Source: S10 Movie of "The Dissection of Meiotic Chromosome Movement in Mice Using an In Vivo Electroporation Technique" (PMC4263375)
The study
The authors electroporate DNA into the testes of living mice so that spermatocytes make fluorescent proteins, then film the cells to study chromosome movement in meiotic prophase I and the roles of microtubules and actin.

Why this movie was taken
It belongs to a set of four drug conditions (control, nocodazole, cytochalasin D, both). Here a wild-type spermatocyte from a 17-day-old mouse (pachytene stage, according to the matching figure) is in medium with 5 µM nocodazole, which destabilises microtubules. Green is GFP-TRF1 (telomeres) and GFP-SCP3 (chromosome axes), both in the same colour; blue is Hoechst (DNA), and the intensely stained blue regions are pericentromeric heterochromatin. Single panel, one nucleus. Images were taken every 30 s for 3.5 min; the file has 7 frames. Stacks of 7–12 sections 1 µm apart were acquired; whether the movie shows a projection is not stated. No clock or scale bar is visible in the frames supplied.

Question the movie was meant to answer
With nocodazole present, how much, if at all, do the telomeres, the heterochromatin and the outline of the nucleus change over time?

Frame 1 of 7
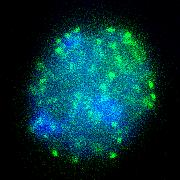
In this pachytene spermatocyte nucleus, paired homologous chromosomes should be held together along SCP3-containing axes, with their telomeres anchored in the nuclear envelope. In mouse spermatocytes, other work shows that SUN1 and KASH5 span the envelope and couple telomeres to cytoplasmic dynein, which pulls along microtubules and drags chromosome ends across the nuclear surface. These movements are thought to help homologs find each other and pair correctly earlier in prophase. Nocodazole removes the tracks, so the movie asks how much motion of telomeres, heterochromatin and nuclear outline persists without them.

At the start, the nucleus is rounded, and many compact GFP foci sit along its rim, as expected for envelope-attached telomeres. They are spread around the periphery rather than gathered into one bouquet-like cluster, which fits pachytene. Foci seen inside the outline may be telomeres on the upper or lower surface, or pieces of axis; both proteins carry GFP, and no continuous axes are resolved. Hoechst marks three main heterochromatin masses, two at the rim and one apparently further in. Several foci border one rim mass, probably because mouse centromeres lie close to one chromosome end, so pericentromeric DNA clusters beside anchored telomeres. A single frame cannot yet show whether movement has stopped.

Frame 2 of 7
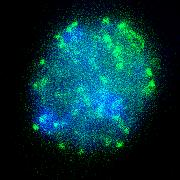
Over these 30 s the telomeres move mostly as a group, with little independent motion. Rim foci on all sides shift the same way, and on top of that the nucleus turns by a few degrees: foci at opposite poles slide in opposite directions, while those on one flank travel further than those on the other. The three heterochromatin masses go along, each keeping its neighbouring foci, and the nuclear outline stays rounded. This fits telomeres still held in the envelope but not pulled separately, as expected if nocodazole has removed the dynein tracks. The shared motion may be drift or turning of the whole cell; with no cytoplasmic marker, nuclear rotation cannot be told apart from it.

One bright interior focus does not fit the shared motion. It either moved sideways or faded as another came into view. A few foci, including one beside a rim heterochromatin mass, also sharpened, so a change in focal depth could explain this. One interval cannot separate that from residual telomere movement.

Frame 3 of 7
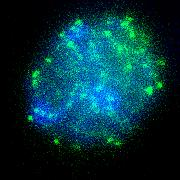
The nucleus turns back. Telomeres and heterochromatin rotate together by roughly 5°, opposite in sense to the turn of about 4° in the previous interval, so after 60 s almost no net rotation is left. Most telomeres therefore still look held in the envelope as one sheet, rocking rather than travelling. The turn is not quite rigid: the upper rim heterochromatin mass swings by about 6° around the lower one and comes some 8% closer to the third, while the line from the lower to the third mass turns by only 1–2°. The outline stays mildly oval with no clear local bulge, but its long axis swings by nearly 20°, so the envelope may be changing shape slightly as well as turning. With microtubules destabilised, residual cytoskeletal force, perhaps from actin, could do this; so could the loose cell rocking in the medium, and nothing here separates these.

A few foci depart from the shared motion. A pair on the flank above the lower rim mass swings to lie along the envelope, and spacing between foci changes on the opposite flank. Some local telomere movement may therefore persist. However, other foci fade or sharpen, so a tilt through the focal planes remains an alternative.

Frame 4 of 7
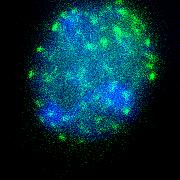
The nucleus is far from still under nocodazole: this is its largest change so far, and the sense of turn reverses once more. The line joining the two rim heterochromatin masses swings back by about 12°, while the telomere and chromatin pattern as a whole turns by only 7–9°. A rigid turn does not explain this. The lower and third masses keep their spacing to within about 5% and the line between them turns by only 2°, so they move sideways together, as a pair, beneath the upper mass; the distance from upper to third mass opens by about a quarter. Interior foci in the upper half slide the other way. The outline becomes more oval, from about 1.16 to 1.24 times as long as wide, and its long axis swings back by nearly 30°.

This combination fits a nucleus sheared into a new shape, with envelope and attached telomeres following. A roll through depth is the alternative, since several foci change brightness or can no longer be matched, including one beside the lower rim mass. If it is deformation, actin or remaining microtubules could supply the force, but neither is visible. The whole nucleus also sits higher, but a frozen nucleus in the two-drug movie also jumps in position between frames, so that shift cannot safely be credited to the cell. Telomeres still line the envelope without clustering.

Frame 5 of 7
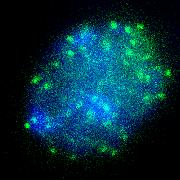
The nucleus swings back again under nocodazole, and further than before. The line joining the two rim heterochromatin masses turns by about 17° in 30 s, opposite in sense to the previous interval, and the pattern as a whole turns by about 14°. Telomeres beside the upper mass, along the opposite flank and at the lower pole largely follow.

The result is a return: the chromatin and telomere pattern now matches that of 60 s earlier better than that of 30 s earlier. The third mass is again closer to the upper one, by nearly a fifth, undoing its earlier separation, while its spacing to the lower mass changes by only about 5%. Reversible deformation or rocking explains this better than lasting chromatin rearrangement. A second row of foci inside the upper flank could be surface telomeres rolled into view, but many cannot be matched individually.

The outline is about as elongated as before, roughly 1.25 times as long as wide. What changes is its direction: the long axis swings by nearly 30° and the upper flank flattens. The lower and third masses turn by only 3°, so the nucleus seems to be sheared as well as turned, perhaps by actin or by residual microtubules; a non-spherical nucleus rolling could mimic part of it. Telomeres remain spread around the rim, so independent telomere-led motion is still unproven.

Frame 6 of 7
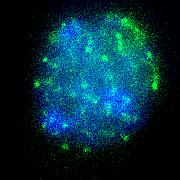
The nucleus reverses once more under nocodazole: the line joining the upper and lower rim heterochromatin masses swings back by nearly 20°. It does not go on rotating; chromatin and rim telomeres return to an arrangement close to that of 60 s earlier, with almost no net turn between the two. Telomeres at the lower pole move the way the lower mass does, so many chromosome ends still travel with the nucleus. The third mass again separates from the upper mass, by about 17%, but from the lower one by only 6%. Such repeatable opening and closing points to an elastic shape change or rocking, and argues against chromatin that flows freely.

The outline becomes rounder, from about 1.25 to 1.16 times as long as wide, and its long axis swings back by about 30°, so neither the elongation nor its direction was lasting.

On the flank opposite the two rim masses, separate foci give way to curved GFP streaks along the rim and a short rod inside it. A similar arc, and an inner bright patch, were present on this flank when the nucleus last held this arrangement, so they are more likely a real structure that comes back into view than smearing during acquisition. They could be SCP3-containing axes or telomeres lined up on the envelope. Force that does not need microtubules remains possible, but its source is not visible.

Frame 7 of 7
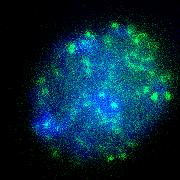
The nucleus is still swinging and changing shape at the end, despite nocodazole. The upper heterochromatin mass turns back by about 16° around the lower rim mass, with two bordering telomeres that also sharpen, and the upper–third spacing closes by almost a quarter. The line between lower and third masses turns by only 1°, so this is again a shear-like change rather than a rigid turn, or a roll that mimics one. The pattern resembles that of 60 s earlier more than the one just before it.

The outline becomes broader, its upper flank flattens and its long axis swings by about 35°. On the opposite flank the streaks give way to separate foci and fainter threads, as expected if that surface tips out of view, and three bright foci now sit around a small heterochromatin patch.

Telomeres stay spread and peripheral. The matching movies help place this, with one nucleus each. The untreated nucleus turns cumulatively in one sense and is usually rounder. With cytochalasin D the nucleus stays nearly round while its telomeres rearrange strongly; with both drugs it is almost frozen. What persists here is therefore mainly reversible swinging and shape change, while steady turning is missing. This fits reports that microtubule drugs abolish mouse prophase chromosome movement and that actin seems to contribute to nuclear shape [PMC6823321], and makes actin the likelier source, although no actin is labelled and incomplete depolymerisation cannot be excluded.

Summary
In mouse spermatocytes, SUN1 and KASH5 link envelope-anchored telomeres to dynein on microtubules [PMC9242646]. In this pachytene nucleus, with nocodazole present, telomeres remain spread along the rim and mostly move with the nucleus and neighbouring heterochromatin. The nucleus rocks instead of rotating steadily: the best-fitting turn changes sense at every 30 s interval. From 0 to 60 s (frames 1–3) it turns about 4° one way and 5° back.

From 90 to 180 s (frames 4–7) the swings grow: the line joining the upper and lower heterochromatin masses moves back and forth by about 12–19° per interval, ending only about 7° from its start. Meanwhile the line joining the lower and third masses turns by no more than 6° and keeps its length within a few percent, while the upper–third spacing opens and closes by up to a quarter. The long axis of the oval outline swings by nearly 20° into frame 3, then by about 30° or more at each step. A rigid turn in the plane cannot do this; shear-like deformation can, and rolling could contribute. Shifts of the whole nucleus may be positioning of the image, because a frozen nucleus in the two-drug movie also jumps.

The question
Telomeres and heterochromatin clearly change position, but reversibly and mostly together with the nucleus. The outline changes too: it varies from about 1.15 to 1.25 times as long as wide, and its long axis swings. Telomeres neither gather into a cluster nor visibly leave the envelope, and small independent movements cannot be separated from focal changes. Compared with the matching movies (one nucleus each), the untreated nucleus turns cumulatively, by about 55° in one sense over 180 s; the cytochalasin D nucleus stays nearly round (at most about 1.1) while its telomere pattern changes almost beyond recognition within 60 s; the nucleus with both drugs is nearly frozen. Nocodazole therefore seems to leave shape oscillation while removing progressive turning and much rearrangement. This fits reports that microtubule drugs abolish chromosome movement and that actin contributes to nuclear shape [PMC6823321]. Actin as the source here is an inference; no actin or cytoplasmic marker is shown.

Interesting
1. The nucleus alternates between two arrangements: frames 4 and 6 match each other, as do frames 3, 5 and 7, better than neighbouring frames match. This could be cyclic actin-based force with elastic recoil, or whole-cell rocking. Fairly sure of the return, unsure of the cause; 30 s sampling cannot give the period, and the study's other nocodazole movie shows no such alternation. Film every 2–5 s with membrane and actin markers.

2. The flank opposite the two rim masses shows a GFP arc and inner patch or rod in frames 2, 4 and 6, but more separate foci in frames 3, 5 and 7. A real structure probably tips in and out of view: tilted axes, aligned chromosome ends or perhaps the XY pair. Moderate confidence in the recurrence, low in its identity. Use separate colours for TRF1 and SCP3, plus γH2AX staining for the sex body.

3. The upper heterochromatin mass swings relative to the other two, which behave as a linked pair. Chromatin regions may be mechanically coupled to different degrees, or projection may mislead. Low to moderate confidence. Track masses in fast 3D, with and without cytochalasin D.

